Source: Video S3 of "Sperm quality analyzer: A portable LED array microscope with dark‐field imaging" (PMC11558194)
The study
The authors build a small, low-cost microscope lit by an array of 61 individually controlled LEDs, and write software to track swimming human sperm and measure their motility. Semen came from a hospital reproductive medicine center; sperm were purified by swim-up, diluted in fertilization medium and loaded into a counting chamber 10 µm deep.

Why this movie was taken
It is one of a set showing sperm under different LED patterns (bright field, dark field, the two combined, and Rheinberg colour contrast). Here the central LED (bright field) and the third ring of LEDs (dark field) are on together, with a 10× objective. No stain or fluorescent marker is described; grey levels come from transmitted and scattered light. Single panel, with the imaging mode and a clock printed on it. The clock runs from 0.03 to 0.93 s over 28 frames, about 0.03 s apart. Scale bar 20 µm. The temperature and donor for this clip are not stated.

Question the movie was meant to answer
How do sperm and their background appear under this combined illumination, and how well can individual sperm be distinguished and followed over time?

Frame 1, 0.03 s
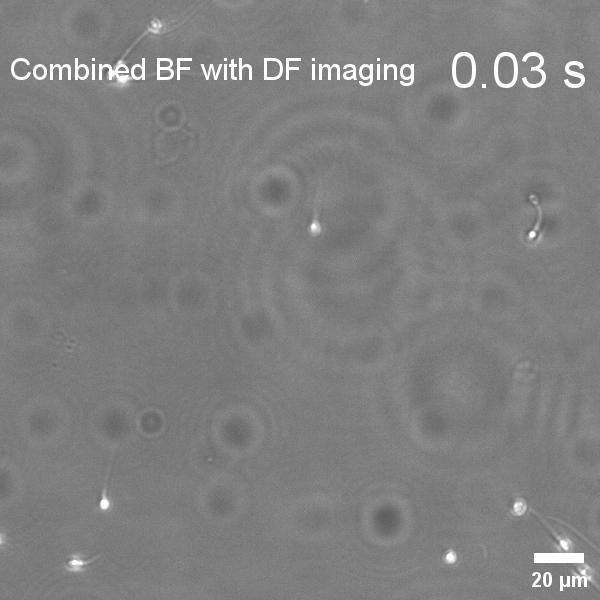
These are human sperm, purified by swim-up, so most should be motile. Each cell is a compact head of condensed DNA capped by an acrosome, a midpiece packed with mitochondria, and a flagellum roughly 50 µm long. Dynein motors, fuelled by ATP from glycolysis and mitochondrial respiration, slide the axoneme's microtubule doublets against each other; this bends the tail in waves that run toward its tip and push the cell head-first. In a 10 µm deep chamber the cells swim almost in a plane, though they can still roll and tilt. The recording asks whether unstained heads and tails stand out well enough to follow from frame to frame.

At the start, about eleven sperm are thinly scattered, one of them half out of the field at the left edge. Closer groupings lie near two opposite corners; in the lower-right one, a long filament from outside the field runs past a sperm whose own tail reaches toward a neighbouring head, so tails could be confused. The dense heads scatter strongly and shine, while the thin flagella fade after about 20 µm in several cells, so their beating tips are probably missed. One cell at the right is a short, curved shaft with a bright knob at one end and a small loop at the other, perhaps an abnormal sperm with a coiled tail. The broad, blurred rings are probably out-of-focus particles, not cells. A single frame cannot yet show which sperm are swimming.

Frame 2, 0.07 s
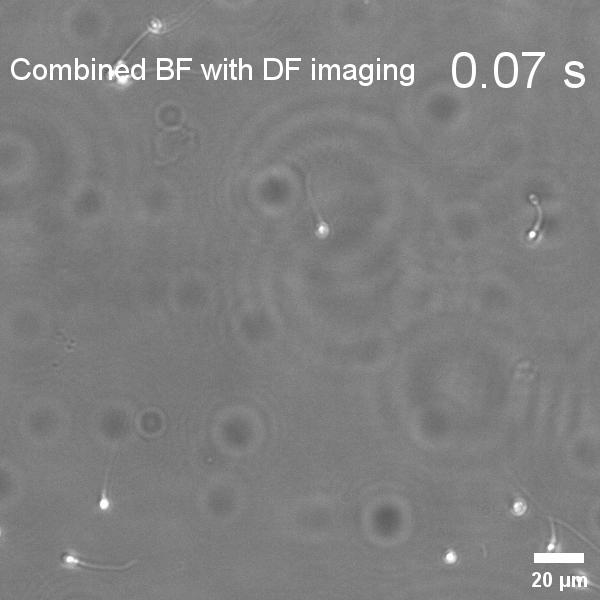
Flagellar beating is now visible, and the sperm differ in how much they move. The central sperm's head shifts about 3 µm sideways while its tail swings the opposite way. This is the yaw expected of a free cell, because a bending flagellum pushes on the fluid and the head recoils. Its head also looks rounder, probably because the flattened head rolled or tilted, or shifted in focus. The lower-left sperm moves about 2.5 µm, mostly head-first, with nearly 30 µm of tail now visible as the flagellum comes into view. In the lower-right group, one head swings about 5 µm across its tail direction, so this is mostly side-to-side movement rather than forward progress. The head at the left edge slips further out of the field, so that cell is moving too.

Adhered human sperm beat at a median near 19 Hz (PMC4448887), so one frame interval spans a large part of a beat, and these steps cannot yet be read as swimming speeds. The coiled-looking cell and several other heads hold position. They may be immotile or stuck, but 0.03 s is too short to tell.

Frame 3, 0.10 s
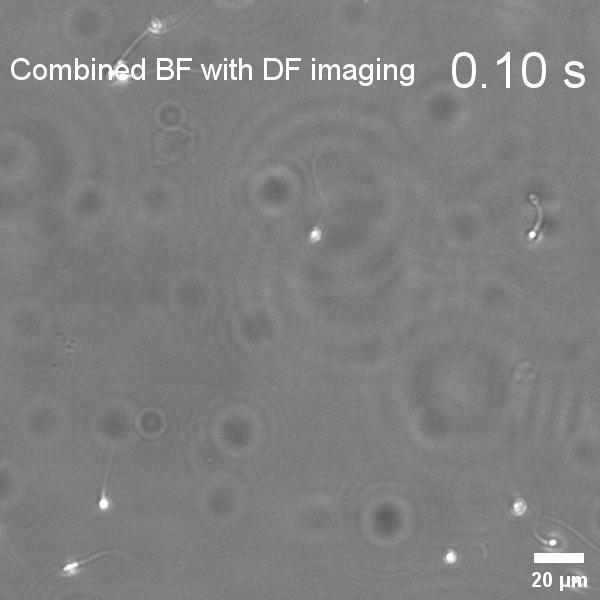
The beating sperm reverse their bends, and their heads recoil with each swing. In the central cell, the flagellum's base now leaves on the opposite side of the head and its outer part curves back, so about 30 µm of the bending wave is visible. The head moves about 3.5 µm sideways and forward and looks compact again, which supports a roll or focus change earlier. The lower-left cell also yaws: its tail flips to the opposite curvature while its head moves about 3 µm across its axis, so its earlier forward step may be partly beat motion.

In the lower-right group, one sperm pivots nearly a quarter turn with a strongly curved tail but little head travel. It may be tethered, or bending asymmetrically. The long filament beside it keeps its shape and place, so it belongs to another, still cell. The short hooked filament beside a stationary head nearby also holds its place, so it gives no sign of beating. At the left edge, the departing head is almost out of the field and its tail trails behind it as a faint line, as expected of a cell swimming out head-first. The coiled-looking cell remains still.

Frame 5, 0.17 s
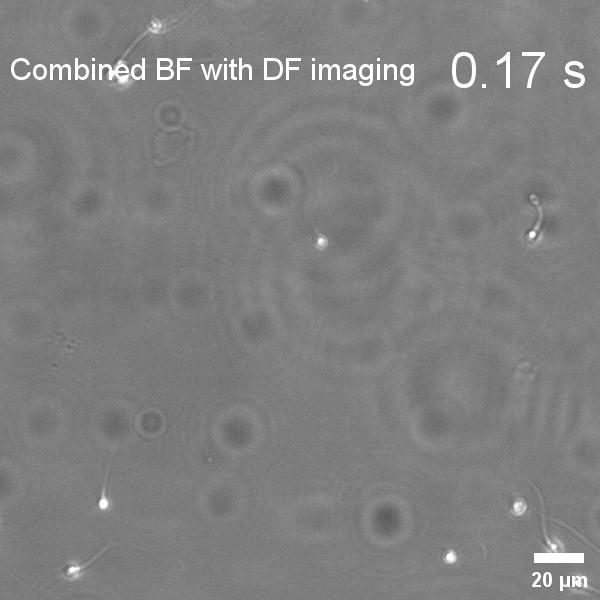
The central sperm now shows forward swimming combined with yaw. Its head first advances about 3 µm, then swings about 3.5 µm sideways with little further advance. Its tail, about 35 µm visible and bowed to one side in mid-interval, then leaves the head on the opposite side; beyond a short base it becomes very faint but can still be traced for about 30 µm, so the bend has reversed along a flagellum that has not gone away. The head is bright and elongated in mid-interval, then rounder and dimmer. This repeated flicker fits a flattened head rolling about the swimming axis, although a change in focus could also cause it.

The lower-left swimmer whips its tail from an S-shaped bend to a straighter form, but its head drifts only 1–2 µm, slightly tailward. Its earlier forward step was therefore probably mostly beat motion.

The lower-right pivoting sperm swings its head out about 3 µm and back while its tail uncurls to nearly 30 µm. Active bending without net progress strengthens the case for tethering. Below it, the corner sperm's partly hidden head changes place and brightness, so that cell is probably motile as well. The left-edge head has nearly left the field. The coiled-looking cell, the hooked filament and the other isolated stationary heads remain in place.

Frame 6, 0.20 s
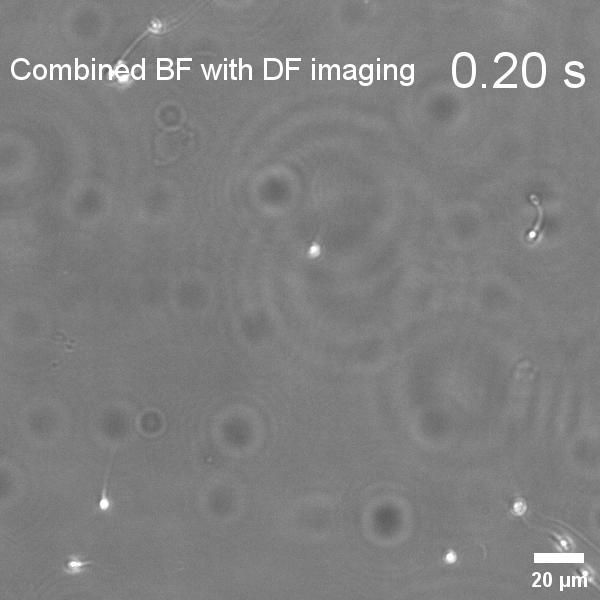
The central sperm keeps swimming by alternating its bends: its head moves about 4 µm, partly forward and partly back across its path, while the base of its tail switches to the opposite side of the head. The tail is hard to see beyond that base, but a faint S-bend can be followed for about 30 µm, so a bending wave occupies the whole visible flagellum. Its head brightens again, which fits continued rolling or a small tilt. One step still mixes yaw with progress, so it is not a swimming speed.

The lower-left beating cell moves its head about 2 µm, mostly across its axis, and its visible tail shortens to a stub, again more swing than advance. In the lower-right group, the pivoting sperm's head jumps about 4 µm as its long tail leaves its earlier position. Such large swings mean any tether must be loose, and the cell may instead be free and yawing strongly.

The coiled-looking cell and the isolated stationary heads do not move, and neither does the short hooked filament beside one of them.

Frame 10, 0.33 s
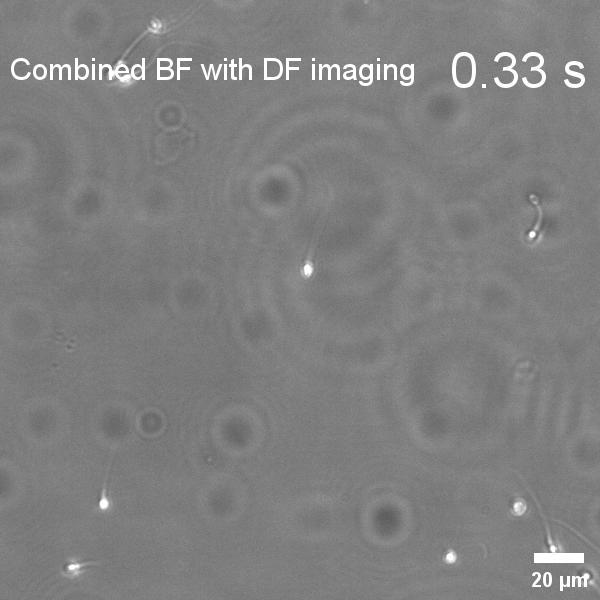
The central sperm now makes clear forward progress: its head advances about 8 µm in 0.13 s, away from its trailing tail. It still yaws, swinging about 3 µm to one side and back. Its head is bright and elongated at 0.23 s and again at 0.33 s, each time with the tail on the same side, and dimmer between. Matching those phases gives roughly 50 µm/s, within the range known for rapid progressive sperm. The 0.1 s repeat suggests a beat or roll near 10 Hz, though sampling at 30 frames per second could disguise a faster rhythm.

The lower-left beating cell sweeps 20–27 µm of visible tail from curved to straighter, yet its head swings about 3 µm and largely returns, so thrust is not becoming travel. It is probably tethered. The lower-right pivoting sperm re-extends over 30 µm of tail, but its head moves about 5 µm mostly across its axis. In the upper-left pair, a flagellum from the lower cell lifts smoothly into a bend, its middle moving about 9 µm over the interval while the head hardly travels. This cell is alive but held, and its tail appears to bend far more slowly than the others'. The last faint length of the left-edge cell's tail is leaving the field after its head. The coiled-looking cell stays still.

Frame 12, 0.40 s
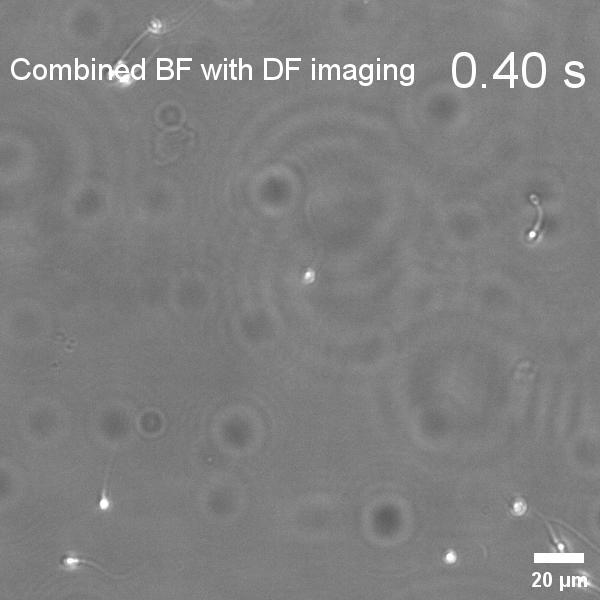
The central sperm goes through the off-phase of its beat, so yaw exceeds progress. Its head swings almost 4 µm to one side with hardly any advance, then about 3 µm back with only about 2 µm of forward travel. The head dims and rounds as its tail takes up an S-shaped bend, repeating the earlier rhythm and fitting a roll or tilt. An arc about 27 µm behind the head is the clearest part of this bend; the middle of the tail is very faint but can be traced to it, so the arc is the cell's outer flagellum.

The lower-left beating cell extends its visible tail from about 11 to 23 µm while its head shifts 2–3 µm, mostly sideways. Just above it, a sperm with a straight tail moves neither head nor tail, so it is probably immotile. The pivoting sperm's head shifts about 3 µm across its axis as its visible tail shortens. The lower upper-left cell keeps its slow bend, its tail steepening near the head, which supports a beating tail on a held cell. The short lower-right hook still does not move.

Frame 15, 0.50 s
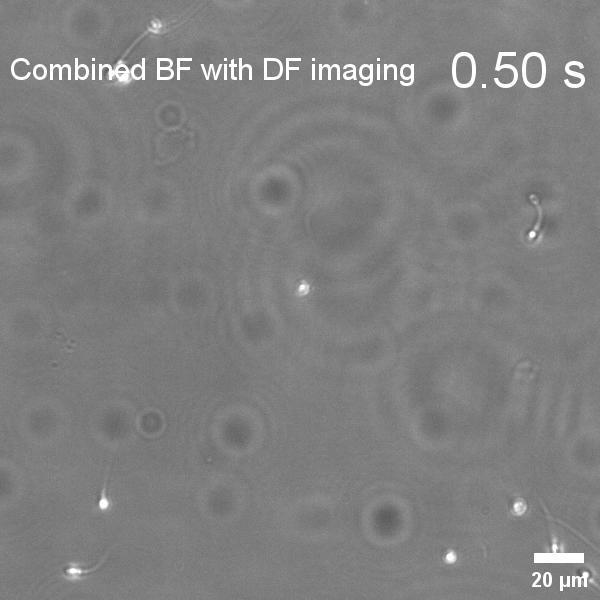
The central sperm completes another cycle of its rhythm while swimming forward. At 0.43 s its head is bright and elongated, having advanced about 3 µm, with roughly 35 µm of tail curving behind it. The head then swings about 3 µm sideways and rounds up with little advance, and swings back about as far while moving slightly forward. By 0.50 s it has returned to the same phase as at 0.40 s, about 5.5 µm further on, so its speed is again near 50 µm/s. The faint arc behind it reappears, displaced by a similar distance, which strengthens its reading as the cell's outer flagellum.

The lower-left cell reverses its tail bend, yet its head shifts about 4 µm mostly across its axis. This time the head does not return, so any tether must allow some movement. The lower-right pivoting sperm swings its head about 3 µm repeatedly and gains little ground. The straight-tailed and coiled-looking cells remain still.

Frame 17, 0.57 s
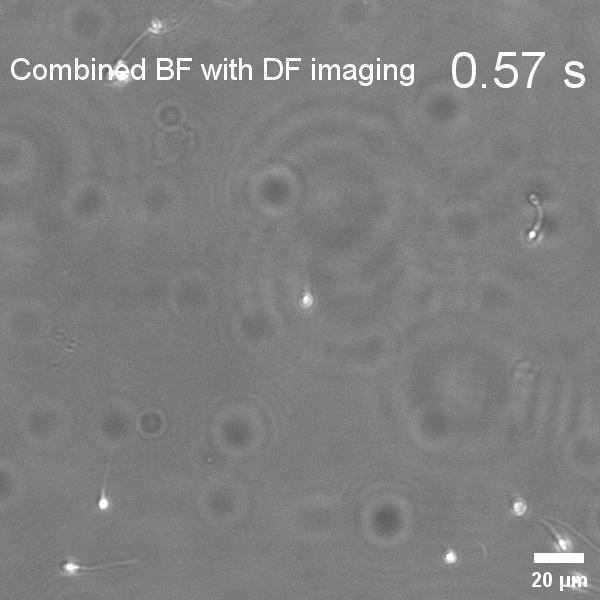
The central sperm keeps swimming forward on the same rhythm. Its head advances about 3 µm to 0.53 s, when it is bright and elongated with roughly 35 µm of tail bowed behind it, as it was 0.1 s earlier. The head then swings over 2 µm sideways while still advancing about 2 µm, and beyond a short base the tail becomes very faint but nearly straight for almost 30 µm. At the matching earlier phases, 0.37 and 0.47 s, the tail was more sharply bent, so the rhythm persists while the waveform changes. The nearly 5 µm gained in 0.07 s mixes beat phases, so it does not show that the cell has sped up.

The lower-left sperm's visible tail shortens to a stub, then reappears nearly straight, about 27 µm long. Its head moves about 3 µm across its axis, then about 2 µm, partly head-first. That small gain still fits a loose tether or inefficient beating.

The lower-right pivoting sperm changes its tail curvature as its head swings about 3.5 µm sideways. The corner sperm's head again shifts and blurs, adding to the evidence that it is motile. The straight-tailed and coiled-looking cells stay still.

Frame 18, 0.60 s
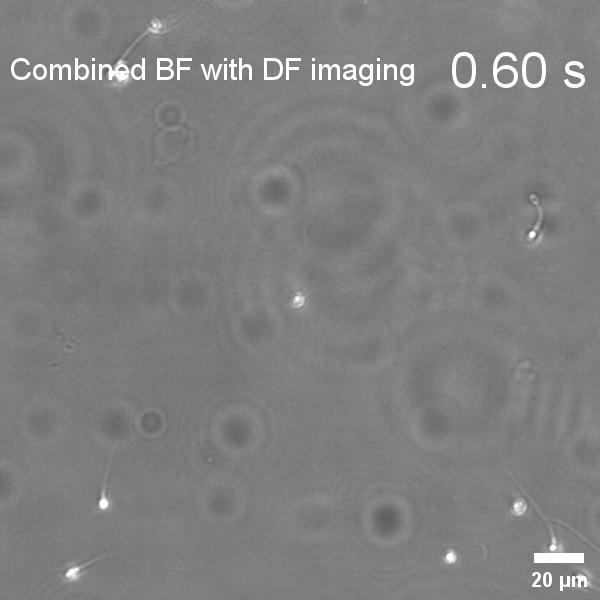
The central sperm enters the off-phase of its beat again: its head swings about 3.5 µm sideways with almost no advance, turning rounder and dimmer as its tail returns to an S-shaped bend. The arc is again the clearest part, about 27 µm behind the head as at 0.40 and 0.50 s, with the middle of the tail only faint. An outer flagellum curving the same way at the same phase each 0.1 s fits a periodic bending wave, whose middle part is probably slightly out of focus.

The lower-left sperm pivots, its tail tilting to a new angle and shortening to roughly 15 µm visible, while its head moves about 2.5 µm mostly across its axis. Recoil again exceeds travel.

The lower-right pivoting sperm straightens its flagellum to about 35 µm as its head jumps about 4 µm, mostly sideways. The tail now passes close to a stationary head, but that head does not move, so the two cells show no sign of being attached. The straight-tailed and coiled-looking cells remain still.

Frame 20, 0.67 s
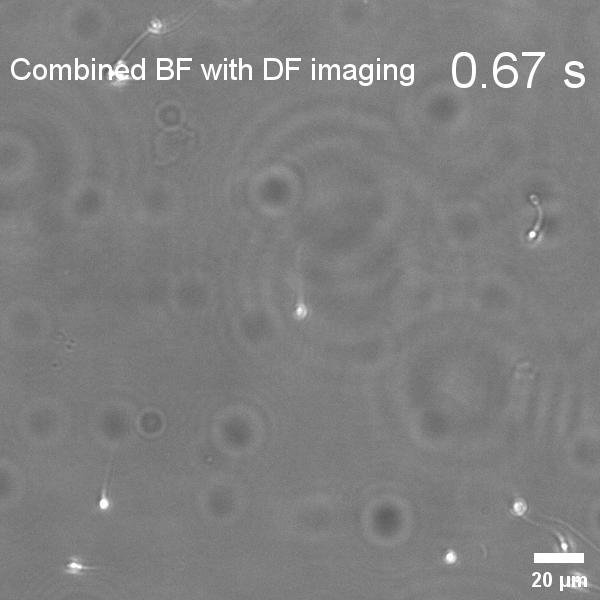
The central sperm comes out of its off-phase and swims forward again. Its head advances about 3 µm to 0.63 s, when it is bright and elongated with roughly 35 µm of tail bowed behind it, as at 0.53 s. It then swings about 1.5 µm sideways with a smaller advance, becoming rounder and dimmer. Because the preceding step added almost no advance, progress since 0.57 s again averages near 50 µm/s. About 26 µm of nearly straight tail is visible, a little clearer than the equally straight tail at 0.57 s, so the flagellum has returned to the same shape after 0.1 s.

The lower-left sperm throws its flagellum into an S-shaped bend, about 25 µm visible, that then fades to a stub. Its head recoils about 3 µm across its axis.

The lower-right pivoting sperm curls its tail, then swings its head about 5 µm sideways. Its tail again reaches the neighbouring stationary head, which still does not move, so the filaments probably just overlap. In the upper-left pair, the lower cell's head has rocked back about 2.5 µm since 0.33 s as its slow bend fades, a small recoil that fits a tail bending on a held cell. The straight-tailed and coiled-looking cells remain still.

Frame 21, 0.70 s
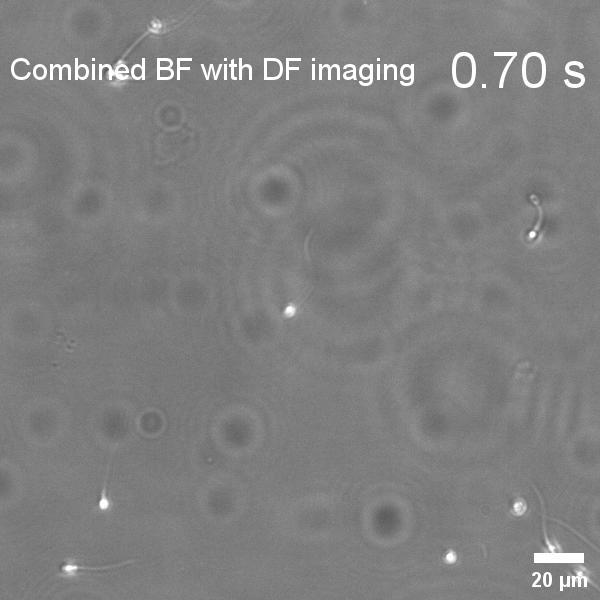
The central sperm is back in the off-phase of its beat: its head recoils about 4.5 µm sideways with essentially no advance, and the base of its tail leaves at an angle away from the swing, then bends back in an S whose middle is faint. The outer arc reappears about 28 µm behind the head, as at 0.40, 0.50 and 0.60 s. This return at the same spacing supports a regular bending wave in the outer flagellum. The head is bright and compact this time rather than dim, so its brightness alone is not a reliable marker of beat phase or roll.

The lower-left sperm re-extends about 27 µm of gently curved tail, while its head moves about 2.5 µm, mostly head-first. One such step may still be beat motion.

The lower-right pivoting sperm's head jumps about 5 µm sideways, and its flagellum swings clear of the stationary neighbour, so the filaments only overlapped. The straight-tailed and coiled-looking cells remain still.

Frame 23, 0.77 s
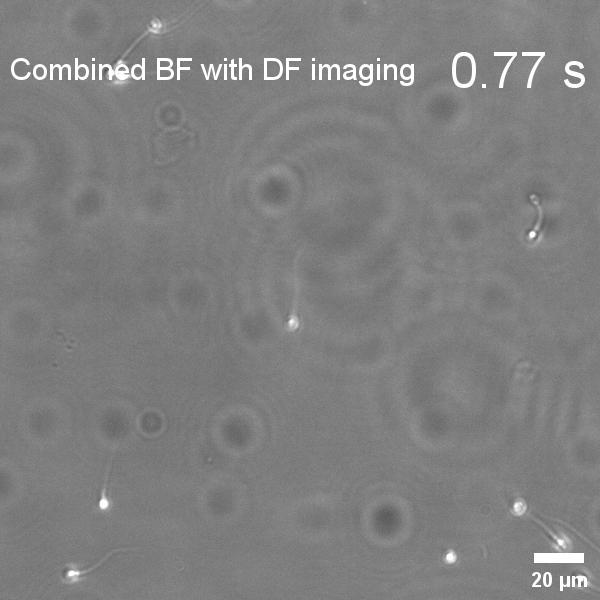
The central sperm completes another beat while swimming forward. Its head advances about 4 µm to 0.73 s, becoming bright and elongated with the tail bowed behind it, then moves only about 1 µm forward and 1 µm sideways, turning rounder and dimmer. The visible tail, about 28 µm and nearly straight, closely matches 0.67 s and repeats the fainter straight tail at 0.57 s. Three returns to the same shape support a roughly 0.1 s rhythm in the flagellum itself, not only in the head. Progress again averages near 50 µm/s.

The lower-left sperm recoils almost 3 µm across its axis, then extends nearly 30 µm of S-shaped flagellum with little further head movement. A bending wave is still passing along the tail, but it yields little travel.

The lower-right pivoting sperm's head shifts about 4 µm, mostly sideways, and its flagellum again overlaps the stationary neighbour, which does not move. The corner sperm's head also shifts and fades, probably leaving focus. The straight-tailed and coiled-looking cells remain still.

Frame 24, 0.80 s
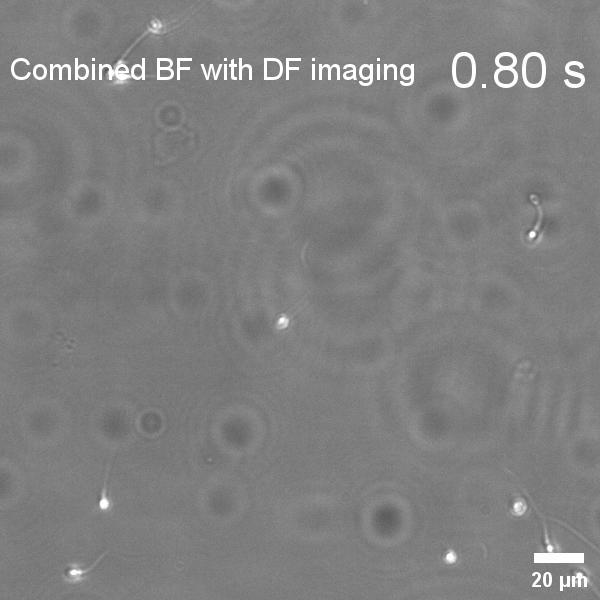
The central sperm returns to the off-phase of its beat. Its head recoils about 4 µm sideways with essentially no advance, so the roughly 5 µm gained since 0.70 s again gives about 50 µm/s. The tail base leaves at a steeper angle and the flagellum bends back through a faint middle to the arc, about 29 µm behind the head. The same S-bend at 0.1 s spacing strengthens the case for one regular beat running along the whole visible tail.

The lower-left sperm's visible tail shortens from an S-bend to a nearly straight 15 µm, while its head moves only about 1 µm, slightly tailward: still beating without useful travel.

The lower-right pivoting sperm's head jumps about 5 µm sideways, with more than 35 µm of flagellum visible, now swung clear of the stationary neighbour. The corner sperm's head looks sharper again, so its earlier fading was probably a brief tilt or focus change rather than departure. The straight-tailed and coiled-looking cells remain still.

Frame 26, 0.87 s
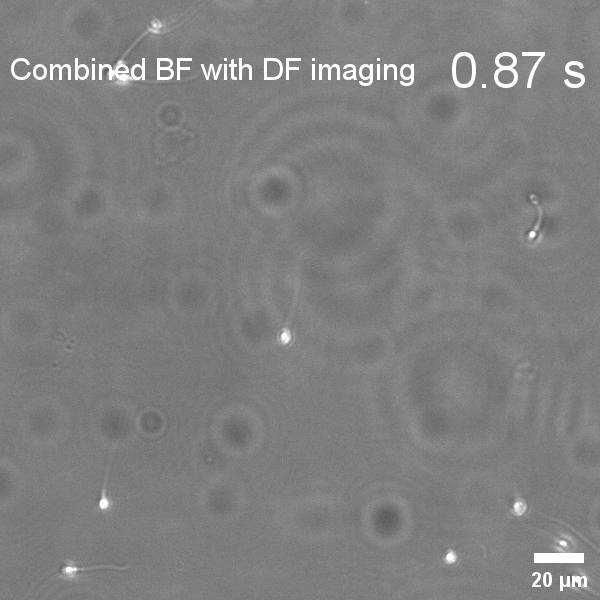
The central sperm drives forward out of its off-phase. Its head advances almost 4 µm to 0.83 s, then about 2.5 µm more with little sideways swing. The arc behind it shifts about 4 µm across the path at 0.83 s before about 27 µm of near-continuous tail appears, as expected if the arc is the outer flagellum. The head stays bright and elongated at 0.87 s, unlike at 0.77 s, so the cycle is not exactly 0.1 s or the tilt has changed.

The lower-left sperm flips its tail base, recoils over 2 µm across its axis, then moves about 2 µm head-first as roughly 23 µm of tail straightens. The lower-right pivoting sperm barely moves, then swings about 7 µm sideways and blurs, probably tilting.

In the upper-left pair, the lower cell's flagellum, nearly 30 µm visible, now bows the opposite way from its bend at 0.33–0.43 s, and its head has begun to rock forward again. This slow reversal shows a beating tail on a held cell. The straight-tailed and coiled-looking cells remain still.

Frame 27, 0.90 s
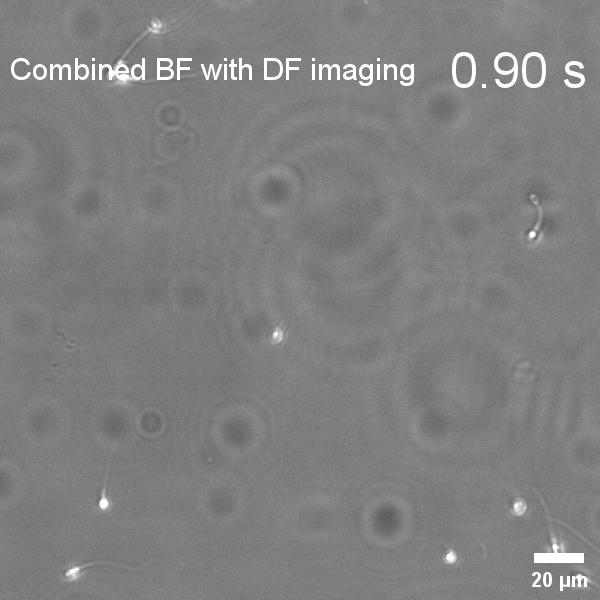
The central sperm swings back into the off-phase of its beat. Its head recoils about 3 µm sideways and slightly tailward, and its tail, nearly straight before, now leaves at a wide angle and bends back on itself; it is so faint that only parts of this curve stand out, to about 30 µm behind the head. Gaining roughly 5–6 µm since the matching phase at 0.80 s still fits about 50 µm/s. The return to this phase on time suggests that the brighter head at 0.87 s reflected a change in tilt rather than rhythm. The bend is wider than at 0.80 s, so the waveform has shifted slightly.

The lower-left sperm throws its flagellum into a shallow S-bend, with about 30 µm now visible, while its head tips and recoils about 2 µm, largely tailward. This cancels its previous forward step.

The lower-right pivoting sperm's head swings about 4 µm and its flagellum now points past the stationary neighbour, crossing the long fixed filament. That filament has kept its shape and place throughout, so it belongs to another, still cell. The straight-tailed and coiled-looking cells remain still.

